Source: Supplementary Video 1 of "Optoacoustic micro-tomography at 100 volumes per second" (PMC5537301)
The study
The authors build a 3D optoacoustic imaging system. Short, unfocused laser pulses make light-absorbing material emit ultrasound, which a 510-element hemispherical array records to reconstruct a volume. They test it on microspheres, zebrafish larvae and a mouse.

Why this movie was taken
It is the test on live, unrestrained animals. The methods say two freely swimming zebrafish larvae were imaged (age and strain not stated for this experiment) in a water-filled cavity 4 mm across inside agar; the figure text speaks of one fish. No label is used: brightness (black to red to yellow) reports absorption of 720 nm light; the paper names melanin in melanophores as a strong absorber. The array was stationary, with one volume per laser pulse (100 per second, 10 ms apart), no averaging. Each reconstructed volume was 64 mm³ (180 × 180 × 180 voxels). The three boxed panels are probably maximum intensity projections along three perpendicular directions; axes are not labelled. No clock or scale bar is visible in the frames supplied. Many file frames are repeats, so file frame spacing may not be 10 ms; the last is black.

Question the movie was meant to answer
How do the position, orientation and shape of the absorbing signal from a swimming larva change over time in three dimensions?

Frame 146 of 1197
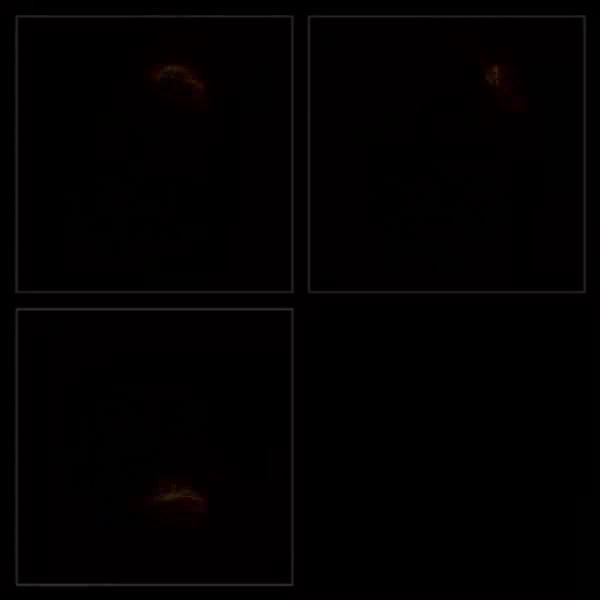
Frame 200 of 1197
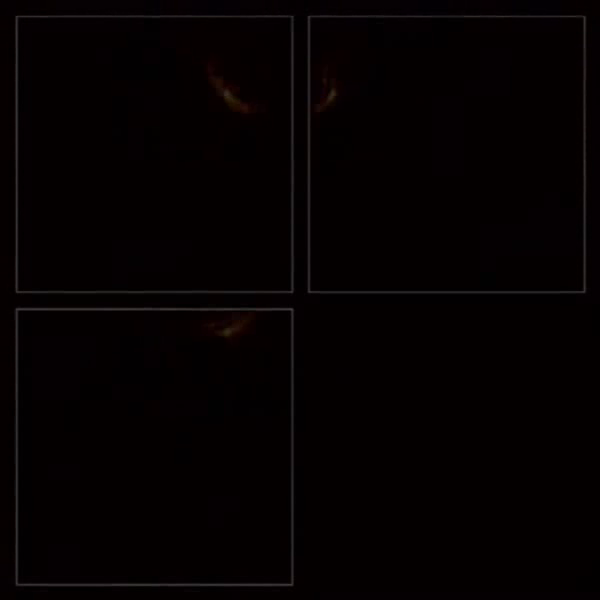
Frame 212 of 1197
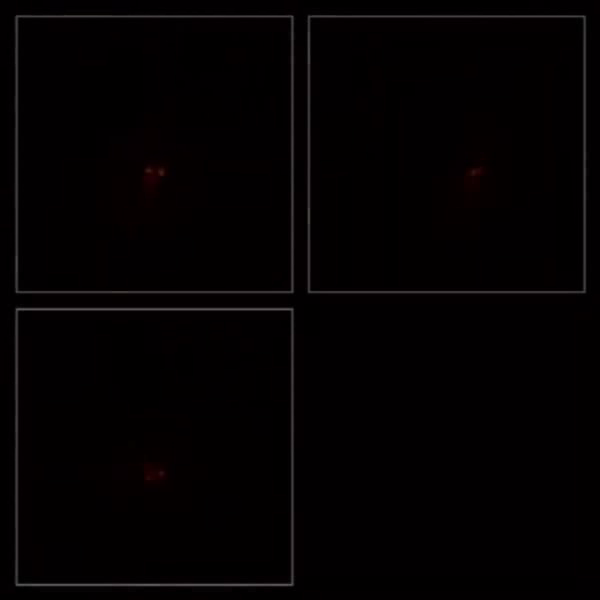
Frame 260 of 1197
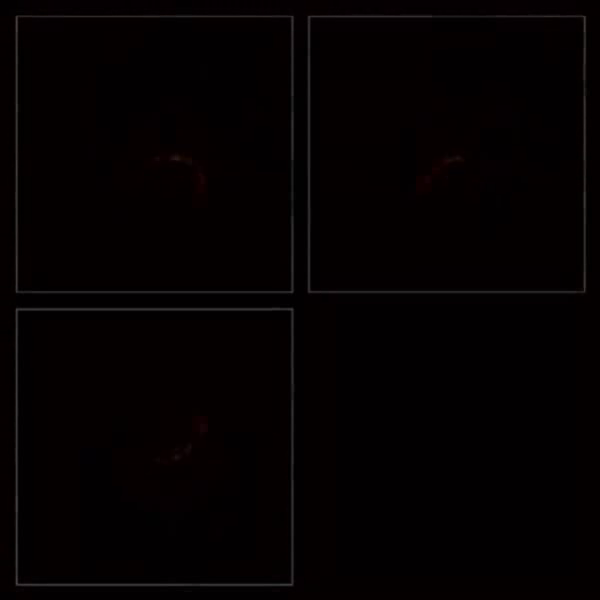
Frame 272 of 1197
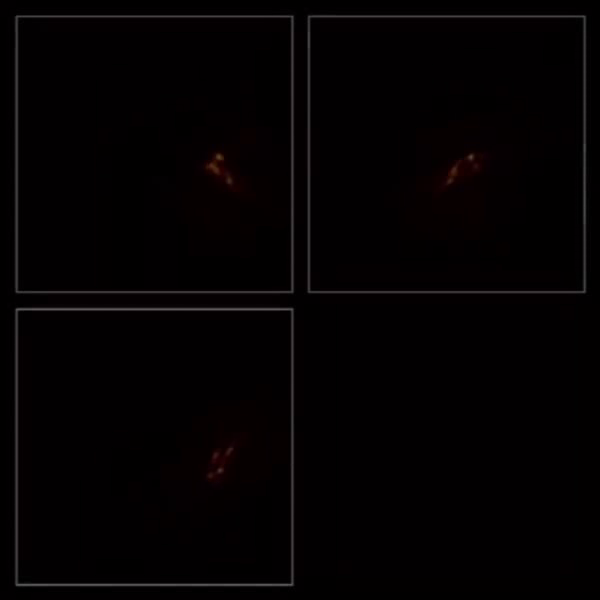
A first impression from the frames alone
The larva's pigment seems to switch between long stripes and a few points depending on body orientation. Seen: when the body lies across the chamber (17, 84, 118, 353, 387), continuous pigment rows dominate. When it points along the axis that the lower-left projection looks down (151, 185, 219), one to three intense points dominate and the trunk is a faint tail. Melanin cannot redistribute this fast. Established: long absorbers emit ultrasound mainly at right angles to their length, and a hemispherical array misses some directions, while compact absorbers emit all round. Inference: the stripes fade when the trunk points along the array axis, so the same fish looks like a different object. The notes attribute this mainly to display range and did not test the link to orientation. If it holds, visible length and brightness are partly a heading signal, and speeds based on the centre of signal are biased during turns. Frame 252, where rows partly return in a steep pose, and 488, where a steep body is bright near the volume's edge, show that position or tilt must also matter.

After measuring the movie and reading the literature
Stripe-or-spot look is no graded tilt signal
In this 3D movie a zebrafish larva looks like long pigment stripes in some snapshots and like one to three bright spots in others, but the look does not rise and fall with body tilt, although too few steep poses were recorded to rule out stripes fading when the fish points almost straight along the detector's axis.

The decisive tests, raw volumes and a fixed larva rotated in agar, cannot be run here, so the cause stays untested. A measurement also went partly against my reading: frames steeper than 30 degrees to the array axis are more spot-like than the rest (median 0.40 of signal in two spots, 17 frames, against 0.26 in 271), and only 1 of 129 row-dominated frames is that steep. This is not significant within clips (permutation p 0.12), and only 4 such frames remain at strict full brightness (p 0.48).

A zebrafish larva carries melanin in compact eyes and in long rows of melanophores. In this movie the fish sometimes appears as long rows and sometimes as one to three bright spots with a faint tail. The movie is 17 clips joined by fades from an experiment with two larvae, so frames 17 and 151 belong to different episodes.

The wide form of the idea, that visible length and brightness are a heading signal, is not supported. Spot share is unrelated to body angle across 288 elongated frames (rho -0.06) and 199 at strict brightness (+0.09). At tilt matched within 5 degrees, spot share changes by 0.15 or more in 13 of 17 clips (strict 9 of 15). Two runs show this directly: frames 221-249 at 23-27 degrees, and 613-621 at 42-44 degrees.

The narrow form, rows fading close to the axis, remains open. A line radiates in a plane perpendicular to itself, so a full hemisphere should miss it only near the axis. A simplified simulation lost lines at 0-10 degrees when coverage stopped at 80 degrees, and at 0 degrees off-centre with full coverage; lines were strong from 30 degrees upward. Fig. 2b shows negative lobes along z even with all elements. Frames 901-905 show rows at 16-17 degrees but are part-faded and not row-dominated by my cut.

The spots often form a pair about 0.2 mm apart, seen at checked frames of 6 clips, sometimes with rows visible on the same body. They may be the eyes, but the spacing is about half that of the eyes in Fig. 3. Position, roll and light probably decide which part dominates; I isolated none of these, and position effects were weak and inconsistent between clips.

Fig. 4b prints the spots-to-row change without comment. The nearest opened paper, PMC6060052, shows limited view hiding pipette walls. What remains is an imaging effect of a known kind: no graded tilt signal, and an unproved narrow blind cone.

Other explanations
(1) Limited view removes rows only near the axis (the reader's idea, narrowed to below about 30 deg): about 35% that it contributes materially there; about 10% as the main cause over all poses. For: 1 of 129 row-dominated frames below 30 deg; pooled medians 0.40 against 0.26; 5 of 7 clips in the same direction. My simulation loses an axial line at 0-10 deg if coverage stops at 80 deg, and also at 0 deg off-centre with full 90 deg coverage (median 0.25 against about 2-2.8 at larger angles); off-centre at 80 deg it is still reduced at 20 deg. Fig. 2b shows residual negative lobes along z even with all 510 elements. Against: permutation p 0.12 and 0.48; lines are strong from 30 deg upward in every simulated case; 221-249 changes at fixed 23-27 deg. The simulation is simplified: 170 evenly spaced detectors, one random draw per condition.
(2) Display scaling hiding faint rows: about 10%. For: scaling undocumented; higher peak brightness goes with lower spot share (rho -0.19). Against: swap at similar peak brightness in 613-621.
(3) Two larvae with different pigment or different parts in view: about 5% as main cause. For: Methods say two larvae. Against: quick changes within clips; pair and rows on one body.
(4) Pigment moving within cells: excluded at these times by established biology.

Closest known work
Nearest opened: PMC6060052 (passages): pipette side walls are obscured in optoacoustic images by limited view; same mechanism, different object. What would be new is only the case of a swimming larva, and my data do not establish it.
PMC5537301 (source, opened): names limited-view loss of elongated structures and claims its array is free of it; no larval tilt test.
PMC9424748 (opened, passages): hemispherical results visually very similar to full sphere, with slightly more negative artefact; tested on an agarose sphere, not lines. It cites Preisser 2013 on vessel-orientation-dependent sensitivity of a linear array (not opened).
PMC9514119 (opened, passages): freely swimming larvae with strongly contrasting eyes; no tilt analysis in the passages.
PMC6059886 (opened, passages): swimming larvae, pigmented eyes; no tilt analysis in the passages.
PMC5200938 (visibility in limited-view tomography): tried, not in the open collection, so unread.

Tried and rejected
First moment analysis contaminated by box outlines, replaced. The "near-full brightness" cut was found to admit part-faded frames and was repeated strictly. Angle against length (rho 0.08) and total signal (0.05) null; length against spot share -0.76 is near-circular. Elongation cut-offs 2, 2.5 and 3: no graded angle correlation. Height as a general driver rejected: inconsistent sign across clips. The claim that physics predicts little effect was too broad and is withdrawn for the near-axis range. Searches found no test of larval tilt; weak evidence of absence.

